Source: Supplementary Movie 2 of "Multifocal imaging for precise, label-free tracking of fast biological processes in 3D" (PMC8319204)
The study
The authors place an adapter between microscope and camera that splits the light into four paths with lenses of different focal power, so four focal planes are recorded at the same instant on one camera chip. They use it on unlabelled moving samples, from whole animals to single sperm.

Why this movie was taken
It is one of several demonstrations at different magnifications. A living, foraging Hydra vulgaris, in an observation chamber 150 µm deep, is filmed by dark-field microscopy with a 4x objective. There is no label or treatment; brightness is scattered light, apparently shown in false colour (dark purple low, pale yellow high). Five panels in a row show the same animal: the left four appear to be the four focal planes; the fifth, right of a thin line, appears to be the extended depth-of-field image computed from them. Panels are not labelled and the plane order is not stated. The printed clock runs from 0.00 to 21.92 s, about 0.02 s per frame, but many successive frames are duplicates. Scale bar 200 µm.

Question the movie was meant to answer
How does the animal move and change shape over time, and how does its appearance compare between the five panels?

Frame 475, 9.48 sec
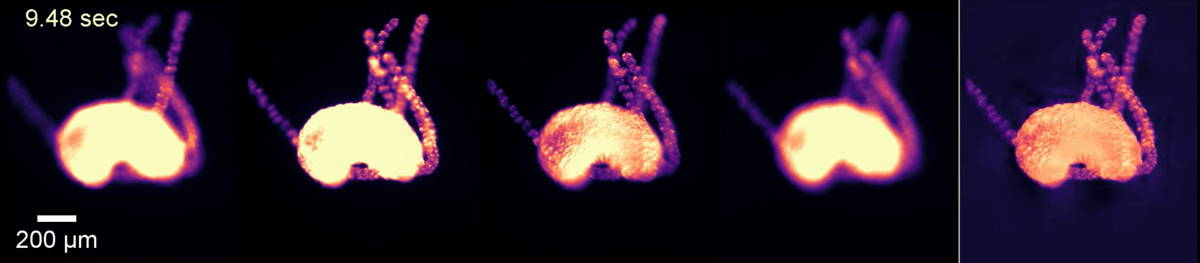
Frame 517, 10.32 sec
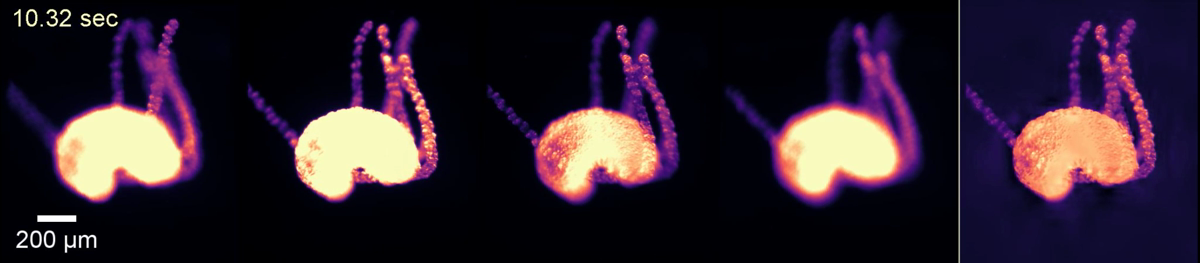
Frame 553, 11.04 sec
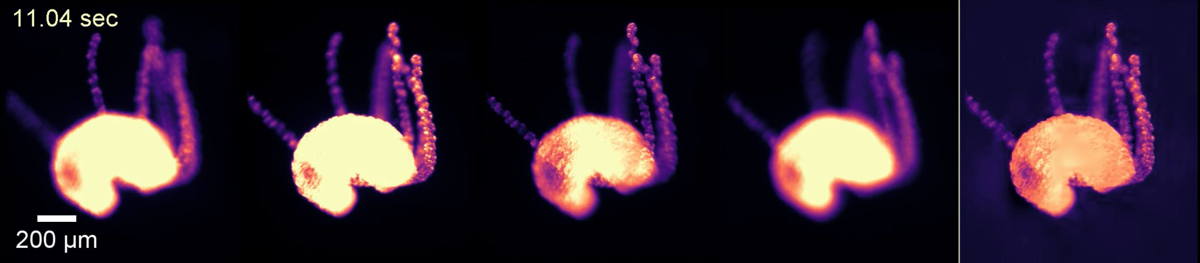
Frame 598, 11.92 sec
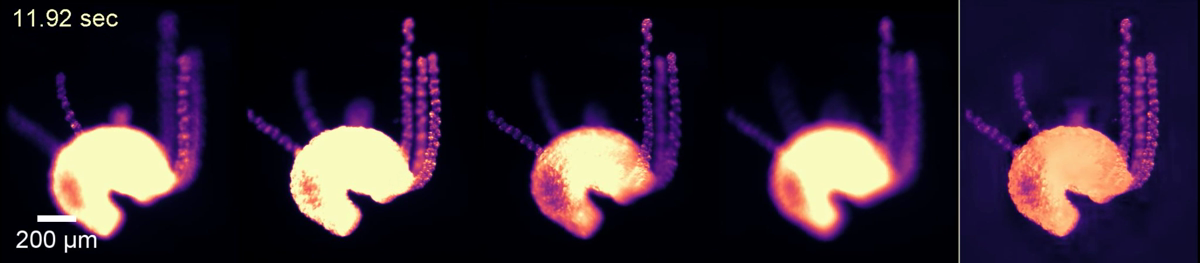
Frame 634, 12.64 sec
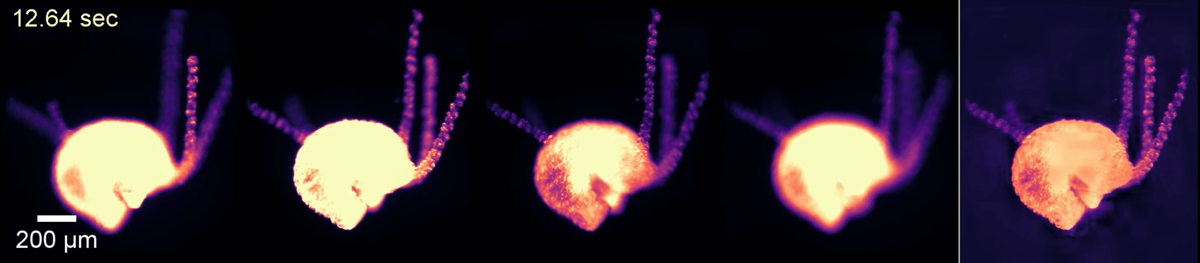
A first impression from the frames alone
The concave-flank tentacle is lost from view just before a tentacle emerges at the same place, which challenges the 'same tentacle retracted and re-extended' reading. Seen: a broad beaded tentacle lies along the concave flank from 0 s. It dwindles to a granular remnant by about 11 s and is essentially gone from the open notch by 11.9 s. From about 12.3 s a blunt, strongly scattering projection grows from this side. Granular tissue is still visible deep in the notch at about 13-15 s. The notes attribute the projection to the tentacle that vanished at the convex flank and do not say what became of the concave-flank one. Around 10 s, about six strands can be counted including it. At 11.9 s there are six without it, because a third parallel headward strand has resolved. Inference: the emerging tentacle could be the concave-flank one, contracted or tucked behind the column, or the polyp may have seven tentacles. Against this, the early flank tentacle is sharpest in the second panel and the emerging one in the first. This matters because the fast retraction and re-extension claim rests on identity.

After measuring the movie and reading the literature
Vanished Hydra strand was probably covered, not withdrawn
A beaded strand beside a folded Hydra's body drops from view just before a tentacle appears in the same notch, but similar tissue is back there after about 0.7 seconds, beside the new tentacle and at another depth, so the strand was probably only covered.

The animal is folded so that its column hides the base of the tentacle crown. The reader saw a beaded strand on the concave side disappear just before a tentacle emerged there, and asked whether the strand is what emerges, or whether there are seven tentacles.

What could not be shown comes first. No frame shows a tentacle crossing the column, which is saturated. Only three of the six final tentacles could be tracked automatically back to frame 597, and two of those end close together; a fourth was followed by eye. The edge at the notch sharpens from about frame 587, before the convex-flank stub is gone at 607-613, so that edge is not that tentacle's tip. And all of this is one event in one animal.

The disappearance is real as an appearance. With one mask, visible granular area falls from 388 px at frame 401 to 3 px at frame 607. It is below 40 px in all 18 decoded frames from 577 to 611, about 0.7 s. Granular tissue is then back at the notch apex, 278 px at frame 655. It is seen together with the new tentacle in 44 of 44 decoded frames from 635 to 721. In that period the patch is sharpest in the second or third panel in 19 of 19 frames sampled, and the new tentacle in the first panel in 12 of 13, though by a small margin. So tissue persists in the notch that is distinct in position and depth from the visible length of the new tentacle. That this tissue is the old strand is inferred: the strand was sharpest in the second panel in 7 of 7, the patch mostly in the third. It could also be the hidden base of the new tentacle.

The count favours no seventh tentacle. Six strands are visible at frame 595 and six tentacles at the end. Two leave view on the convex side and two come into view, and pairing them by ring order makes the convex-flank tentacle the one that emerges. It widens and blurs as it shortens, as foreshortening predicts, and the new tentacle unrolls with a hook. A swing through the viewing direction therefore fits better than fast retraction and re-extension, but is not proved.

The paper uses this Hydra only to demonstrate the optics; its Fig. 1 shows a moment before the loss. Bending and tentacle swaying are ordinary Hydra behaviour. What is left is a caution about identity in this movie.

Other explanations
(1) F is the base of Tb/P itself, one tentacle seen in two places: about 15%. For: agrees with the count, with an early leading bend, and with the patch lying beside the base of P. Against: depths differ, but one tentacle can span depths.
(2) F is a separate tentacle that contracts and re-extends as P: about 10%. For: same notch; P's edge sharpens while the Tb stub is still visible; P is sharpest in P2 later (16 of 16), as F was (7 of 7). Against: patch and P coexist 44 of 44; only six tentacles later, so a seventh must stay hidden for over 9 s.
(3) Tb truly contracts and re-extends: about 5%. Against: widening and defocus while shortening, hooked unrolling.
(4) Other or undetermined, including patch not being F: about 5%.
Display effect: not the cause of motion, but column saturation in P1/P2 hides the crossing and makes the covering look like loss.

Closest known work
PMC5922975 (opened, passages): Hydra vulgaris behaviour from 53 animals at 5 Hz; tentacle swaying, body swaying, bending and feeding are named behaviours. Same: bending and tentacle movement are ordinary. Differs: no depth, no identity of single tentacles through occlusion. What is left as new here is only an identity caution for this one movie. PMC7452734 (opened, no match to the terms). PMC9856110 (abstract only): light-sheet Hydra in flow.

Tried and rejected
L-gap-F path length: sum drifts 159-171 px to frame 301, 204 by 551, contaminated by the foot-lobe edge; L's extrapolation misses F by 4-28 px. First P tip tracker picked the foot lobe. Common crown centre: lines miss by up to 12 px (frame 1097) and 13 px (frame 1033), weak. Single-ROI sharpness contradicts the plane assignment in places: Ta sharpest in P2 at frame 517, Tb in P2 at 439 and in P3 at 533; the 533 box may include neighbours. Two-mask F area replaced by one mask. Angle tracker failed for Td and Ta. First attempt at these tests returned no output. Colour inversion with magma is approximate (mean error 3.5), so intensities are relative.

